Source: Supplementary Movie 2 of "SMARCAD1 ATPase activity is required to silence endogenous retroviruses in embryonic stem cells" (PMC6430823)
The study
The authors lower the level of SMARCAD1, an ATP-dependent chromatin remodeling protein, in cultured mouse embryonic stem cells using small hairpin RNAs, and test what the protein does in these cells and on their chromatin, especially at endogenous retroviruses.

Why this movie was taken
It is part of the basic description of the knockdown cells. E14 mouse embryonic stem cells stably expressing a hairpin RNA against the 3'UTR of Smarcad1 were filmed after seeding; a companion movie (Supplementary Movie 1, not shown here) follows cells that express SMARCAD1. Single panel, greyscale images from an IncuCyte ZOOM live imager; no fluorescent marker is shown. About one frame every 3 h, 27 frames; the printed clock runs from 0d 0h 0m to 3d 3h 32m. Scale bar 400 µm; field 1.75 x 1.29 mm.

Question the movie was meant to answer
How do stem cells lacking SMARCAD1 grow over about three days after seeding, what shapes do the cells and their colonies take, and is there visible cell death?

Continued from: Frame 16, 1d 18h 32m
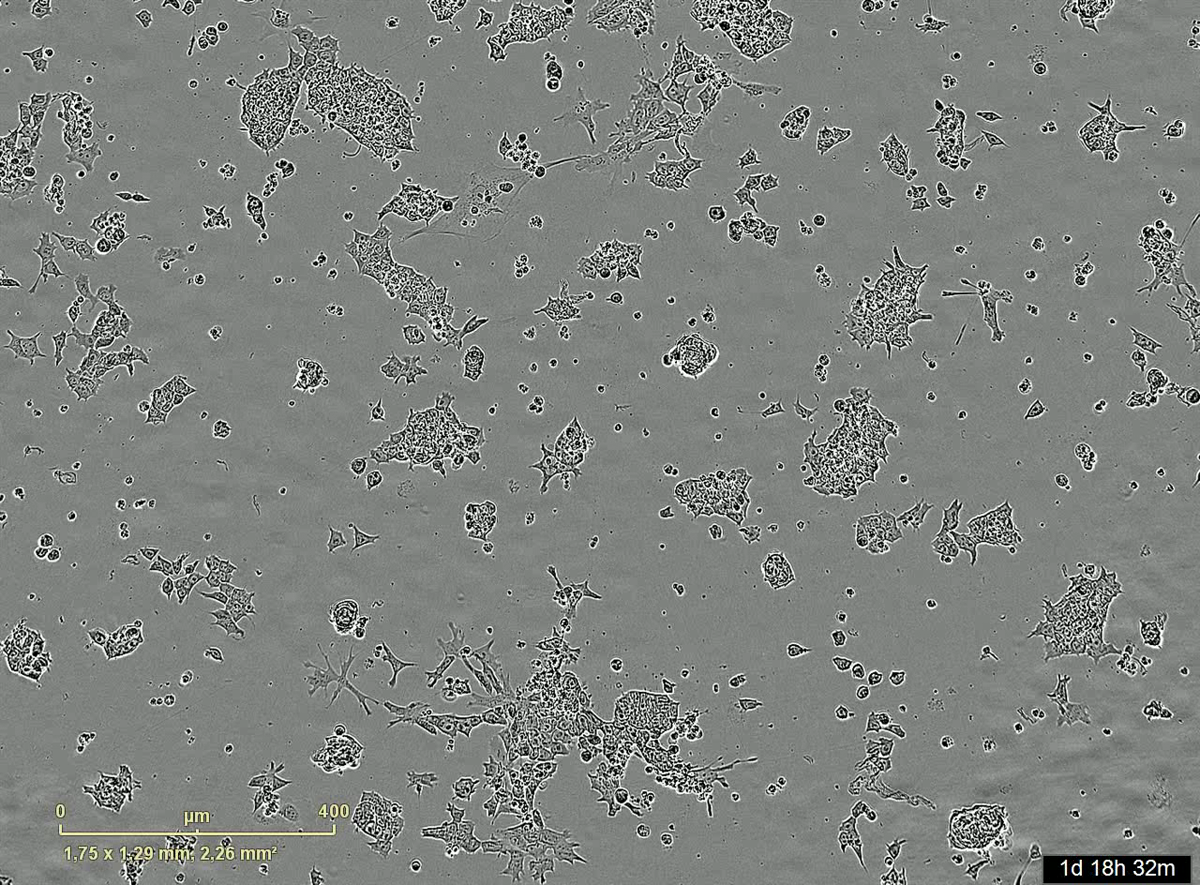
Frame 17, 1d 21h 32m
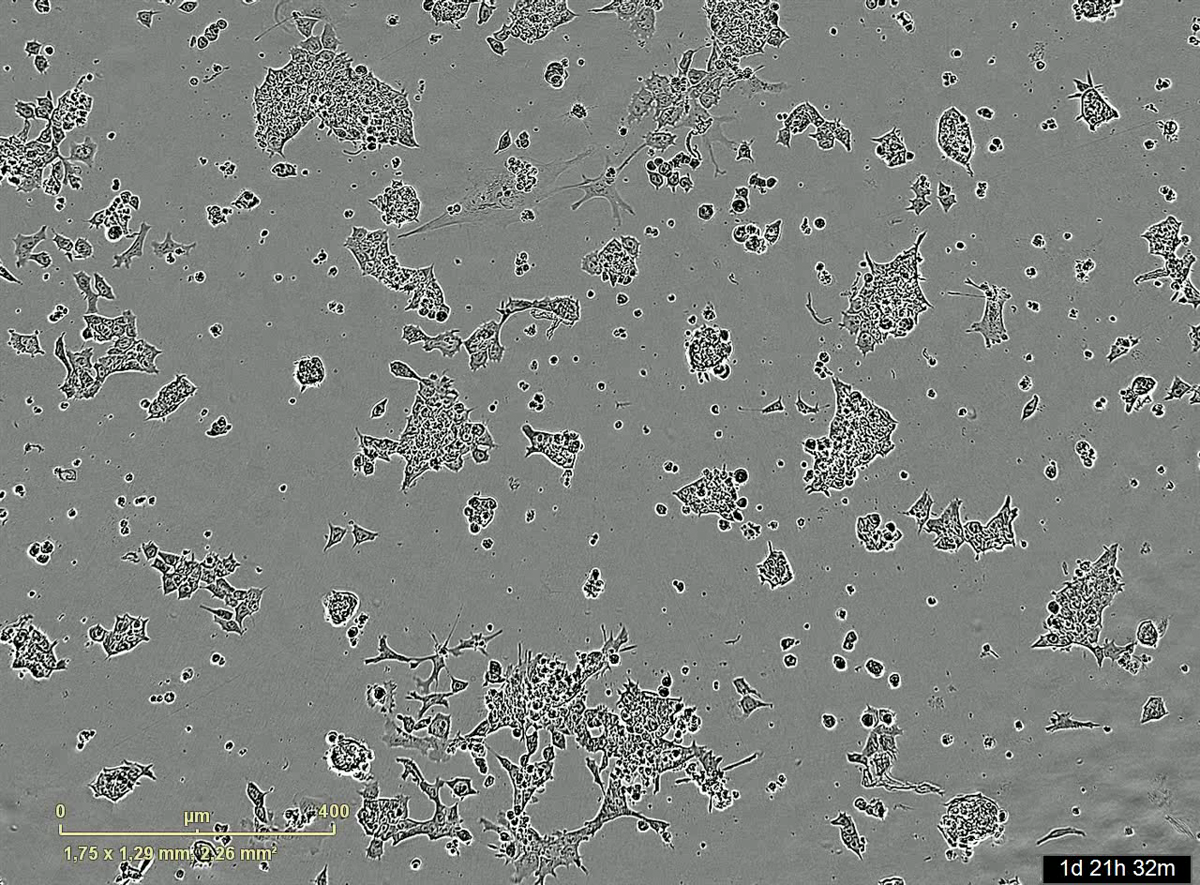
The colonies are mostly contracting and relinking, most dramatically in the largest group. Its lower core, a sheet of broad polygonal cells three hours ago, drew up into a dense, refractile mass, so that epithelial-like look was not a settled state. Its compact right lobe lost its smooth border, put out short spikes and joined the core more broadly. The left-hand chain broke up, leaving star-shaped cells linked by thin processes. Rising actomyosin tension could explain both the thickening and the broken links.

Elsewhere contacts were remade. The upper-left band filled its cleft into one sheet. Near mid-field, a tight ball apparently opened and strung up with spiky neighbours into a chain about 250 µm long, while the colony below it spread from about 105 to 175 µm tall, too fast for division alone. Toward the upper right, an irregular cluster rounded into a smooth oval.

Bright round cells now stud the largest group's core; they could be dividing, dying or piled up. Widespread death is still not visible.

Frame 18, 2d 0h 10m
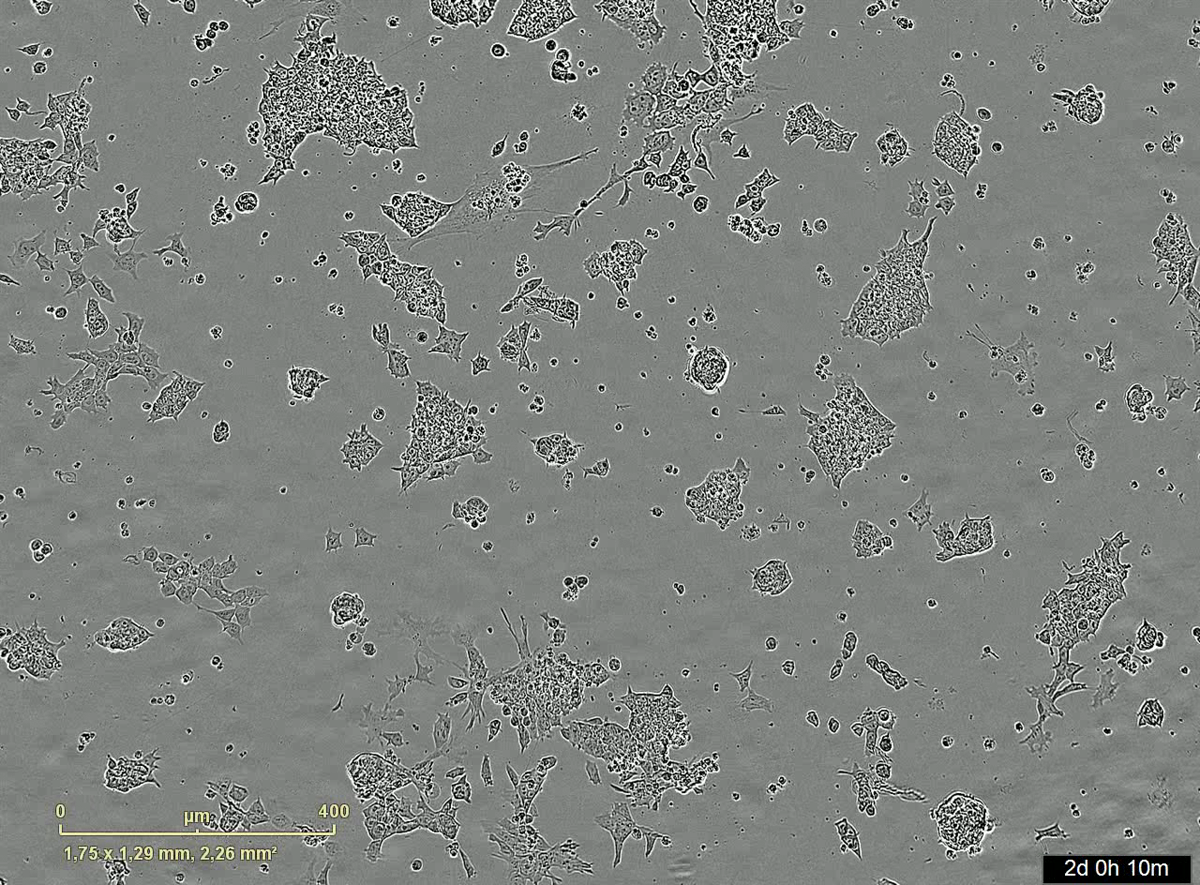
The colonies are remodelling links rather than moving together toward compactness, as some groups condense while weak bridges give way. The largest group's core is a dense mass, and its broad link to the right lobe narrowed to almost nothing. Fewer bright round cells show on top of the core, and star-shaped cells on its left flank are hard to see, but even stationary round cells elsewhere look about a fifth fainter now. Softer focus explains at least part of both changes, so flattening cannot be assumed.

The 250 µm chain near mid-field broke into several clusters after less than 3 h, and the colony below it released its left arm as a separate, spiky island. Conversely, the jagged chain right of centre drew into a smooth-rimmed oval, leaving one star-shaped cell behind. Cortical tension and cadherin adhesion probably round cells up where contacts are many, whereas traction breaks thin links.

At the same clock time the control cells sit in separate, round, mostly smooth domes, as mouse stem-cell colonies usually do. The knockdown colonies are flatter, more elongated and more jagged, so cells lacking SMARCAD1 apparently resist compact colony form, though this is one field of each.

Round cells and debris persist, without widespread death.

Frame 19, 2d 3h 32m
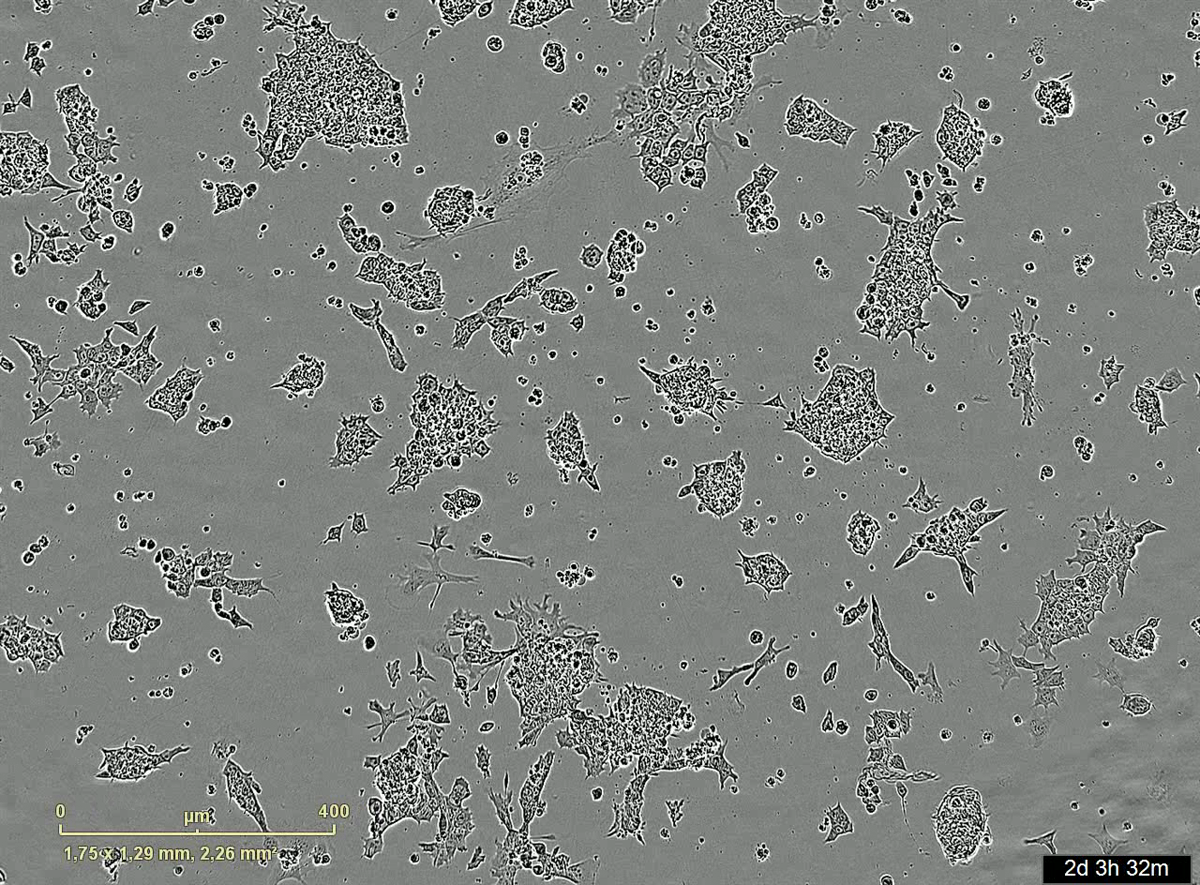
Several rounded colonies have reopened and are gripping the substrate again. The domed ball near mid-field flattened into a spiky sheet, a nearby smooth colony sprouted points, and the newly rounded oval right of centre became a star with long arms. Renewed actin protrusion and integrin adhesion probably overcame cortical rounding, so a dome is a passing state in these knockdown cells.

The largest group's core spread a fan of thin protrusions along its upper edge and widened its link to the right lobe. The cells on its left flank are again distinct branched and spindle forms, mostly because contrast has recovered across the field, so this need not be retraction; the fibrous cell does look narrower. One small mid-field cluster lengthened after joining a star-shaped neighbour, so recruitment still contributes to growth.

Just above the largest group, a few round cells became a clump of smaller round bodies, possibly apoptotic blebbing, but no widespread death is visible.

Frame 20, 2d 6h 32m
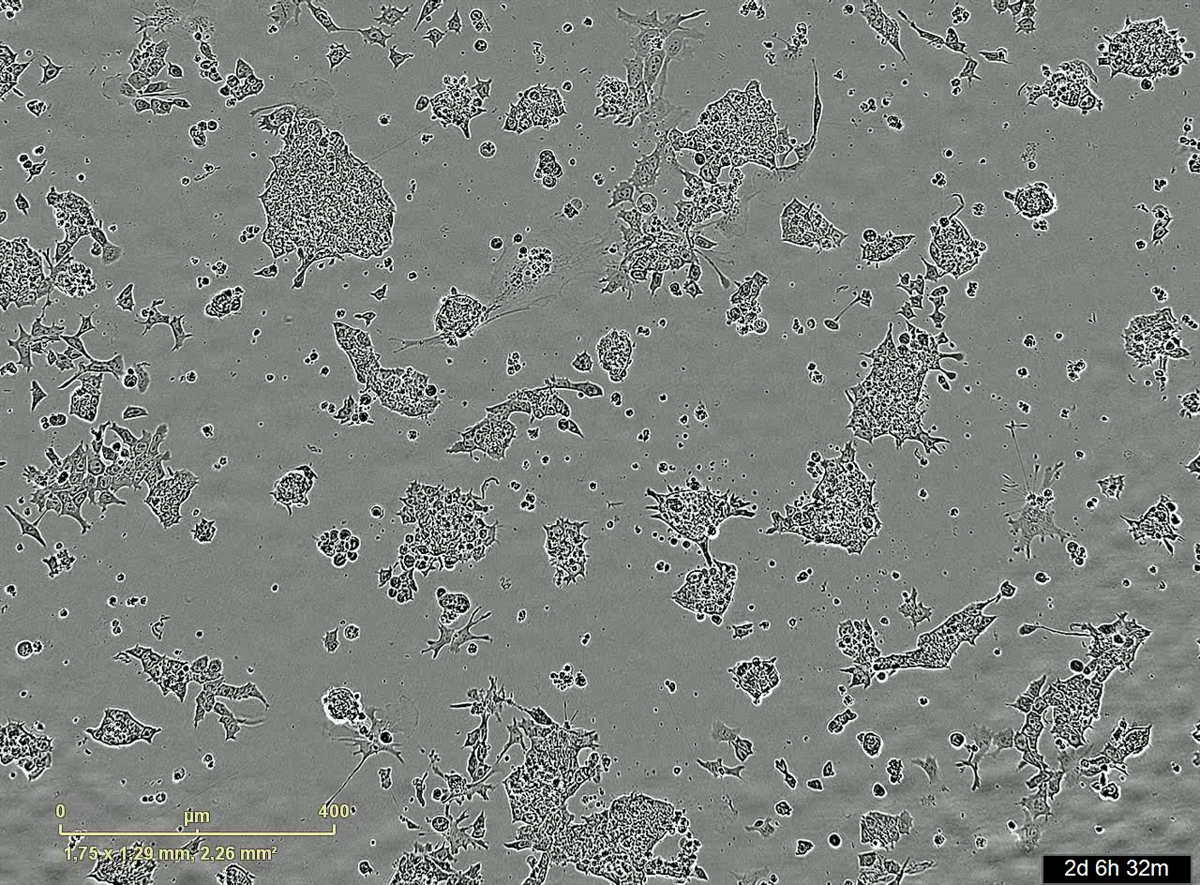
Colonies mostly reconnected and reinforced contacts over these three hours, so the reopening seen earlier served partly as a route to fusion. The whole field was displaced, so cells new at the upper margin are not recruits. At mid-field, the spiky sheet and the colony below it, previously separate, are now joined by a narrow bridge. The branched chain to their left absorbed its oval neighbour and thickened into a lobed sheet, while the star right of centre drew in its arms and linked to an adjacent cluster. Protrusions probably make first contact, then cadherins and actomyosin shorten the gap.

The upper-left band smoothed its flank, suggesting tighter cortical tension. Conversely, a small spiky cluster left of mid-field loosened into distinct round cells, probably losing substrate grip; death or detachment is possible.

A few round cells in the upper centre carry clear blisters, consistent with local death, and the suspected apoptotic clump persists, but no broad wave of death is visible.

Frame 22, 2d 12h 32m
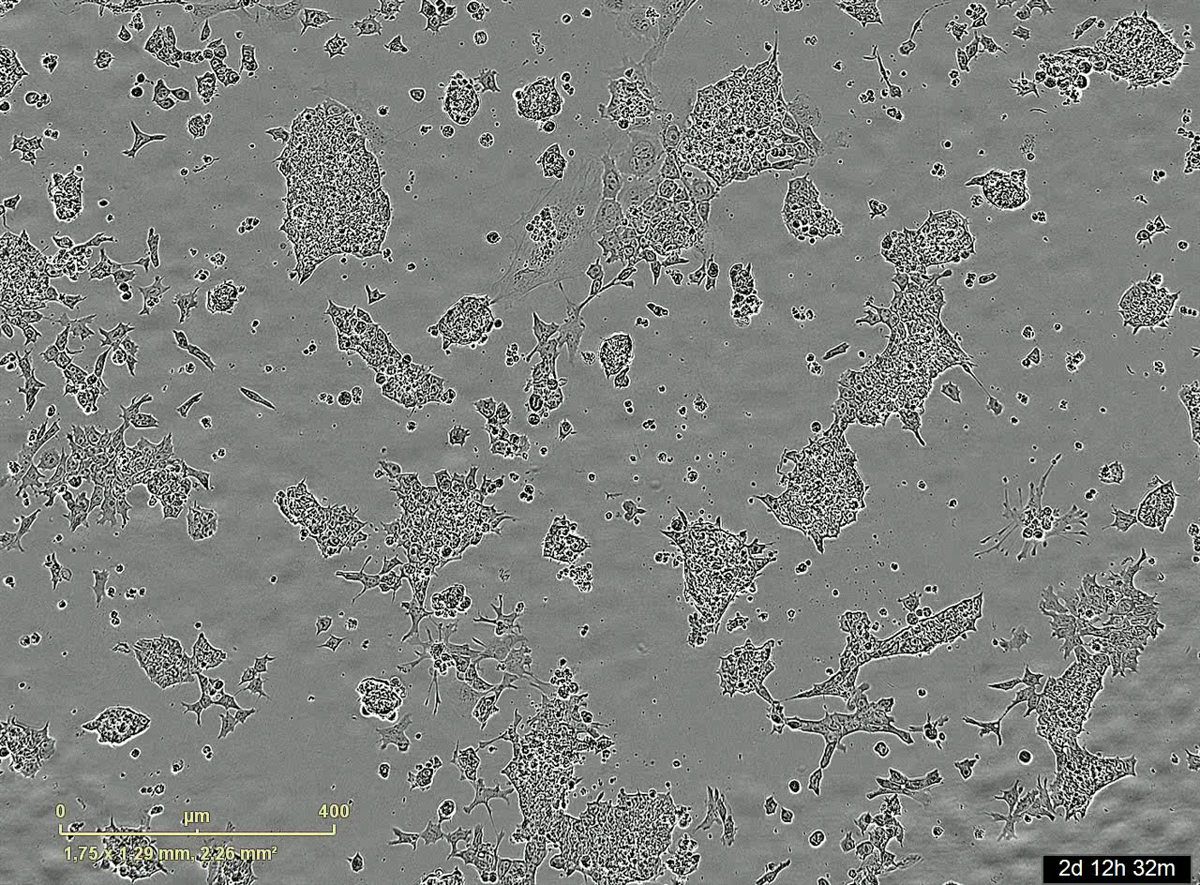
Fusion is now building larger structures, as provisional bridges mature into shared sheets. At mid-field, the two colonies joined by a narrow bridge merged into one column within about 3 h, then a triangular sheet roughly 200 µm tall. Right of centre, three colonies and the spiky cells between them linked into a chain about 500 µm long. Below it, spindle cells assembled into a flat branched group now touching or nearly touching arms from two neighbouring colonies. Actin protrusion probably makes contact, then cadherins and actomyosin consolidate it. Elsewhere the branched chain near mid-field broke into clusters, so stability still varies.

The loosened round cells left of mid-field regained spikes, then merged with the adjacent ball. My suspicion of death there was probably wrong: the rounding was reversible.

Near the right edge, a thin star-shaped patch has withdrawn around round cells, leaving radiating threads, probably retraction fibres; its fate is unclear. Round cells and debris persist without widespread death.

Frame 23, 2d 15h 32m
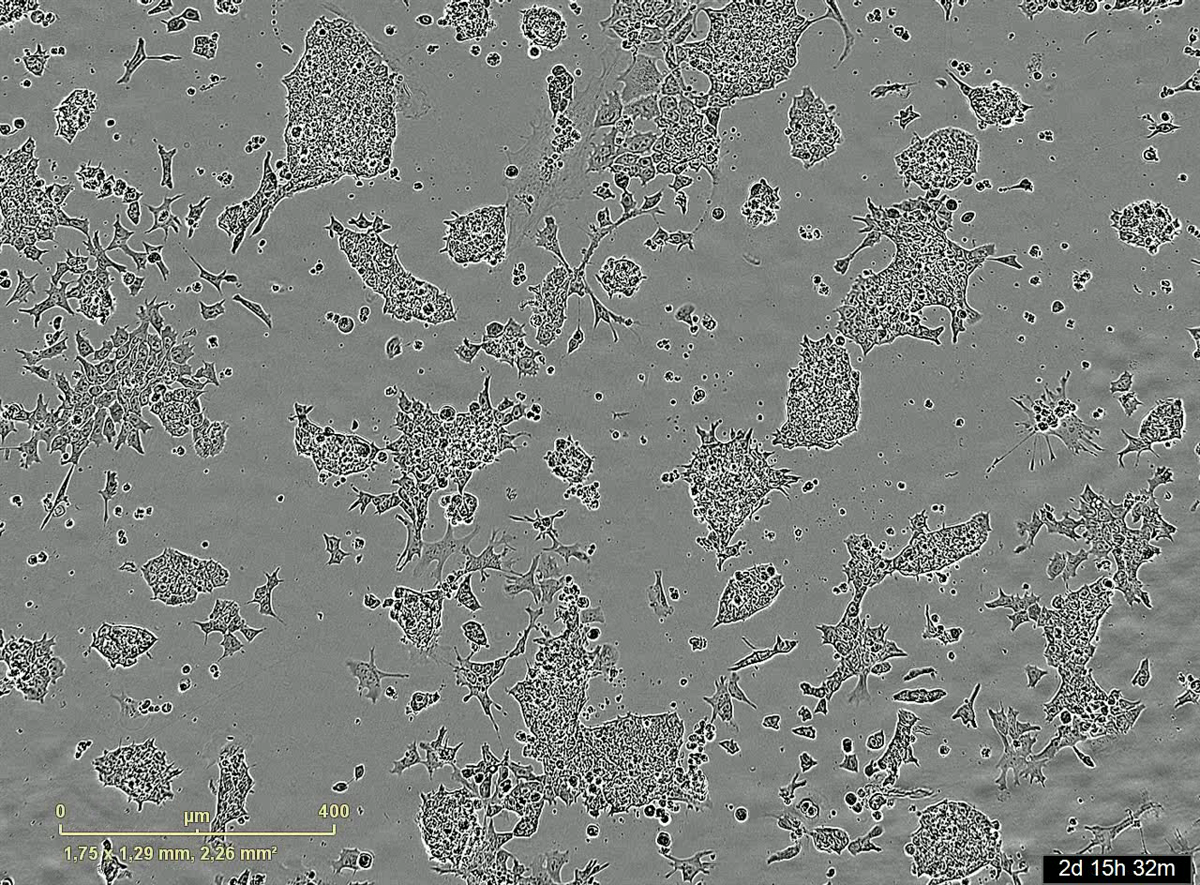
The colonies are trading thin bridges for compactness again, while their broad junctions hold. The 500 µm chain right of centre has been pulled almost into three units: the upper colony rounded off, the lower one drew in its spikes to become a smooth-edged block, and the middle one kept its long arms. About one cell's width of contact remains at each neck, so rising cortical tension has thinned these links nearly to breaking; probably only contacts many cells wide resist it. The nearby spiky colony let go of the branched group and became a smooth oval, while that group shortened its arms and thickened, strengthening its link to the colony above.

Fusion and growth continue elsewhere. A round ball beside the tall upper-left colony apparently opened into elongated cells that joined its lower tip, and two spiky colonies left of mid-field made contact. The triangular sheet stayed whole but hardly grew. Within the area common to both views, the cells' footprint still rose by roughly an eighth in 3 h.

The whole field moved again, so cells at the lower margin are not recruits. The round cells on retraction fibres persist, without widespread death.

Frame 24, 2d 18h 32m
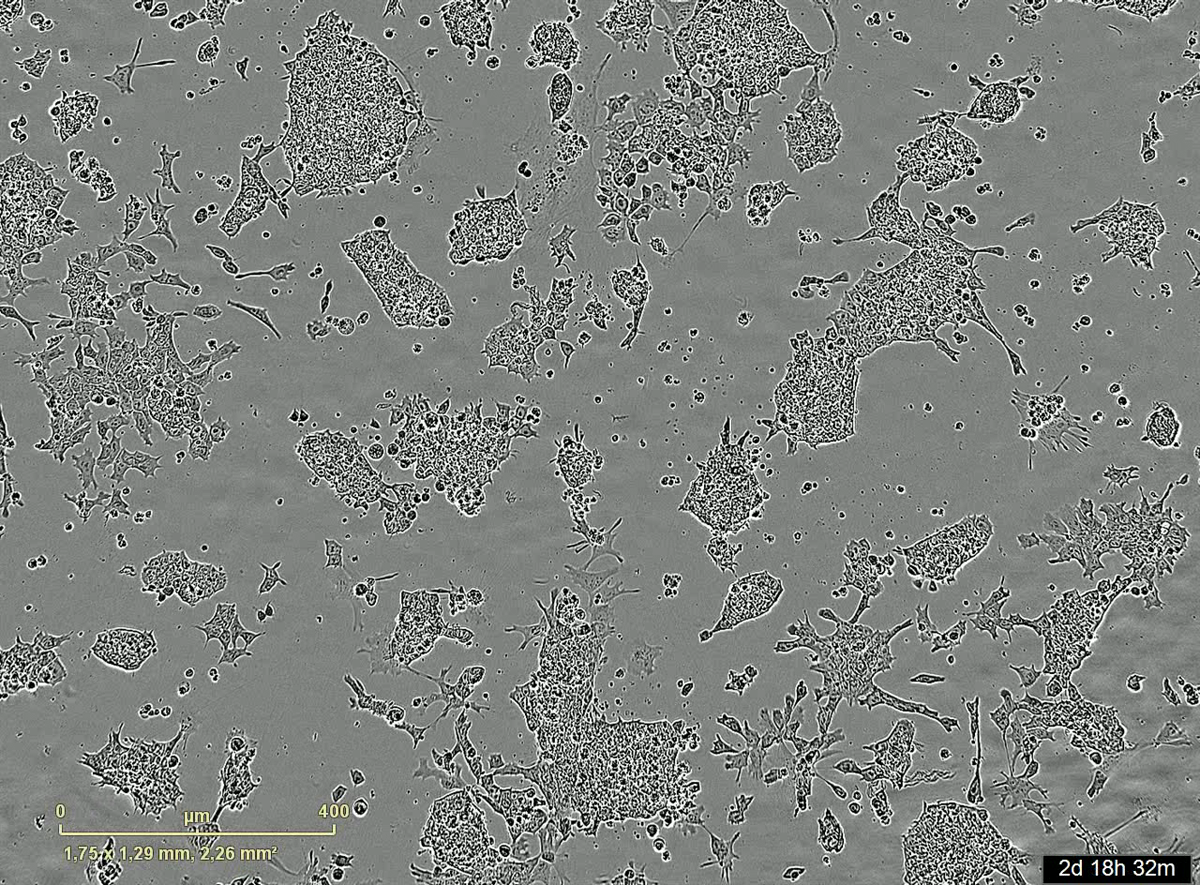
The culture has swung back toward contact, showing that thinned links can be rebuilt within hours. Right of centre, the lower block and the middle colony widened their point contact into a broad front, while the upper colony still hangs on by a narrow neck and the middle colony keeps its long anchoring arms. Nearby, the branched group flattened and sent out fresh arms, yet the oval colony above it pulled free. Actin protrusion and contraction are evidently acting side by side.

The mid-field triangular sheet narrowed from about 165 to 120 µm and pinched off its lower tip into a lobe, probably under rising cortical tension. The upper-centre polygonal cells likewise became smaller and more refractile. In contrast, the tall upper-left colony widened from about 165 to 200 µm while staying dense, so division probably contributed alongside spreading.

The patch on retraction threads now looks partly re-spread, suggesting that some of its cells are alive. Scattered round cells persist, without widespread death.

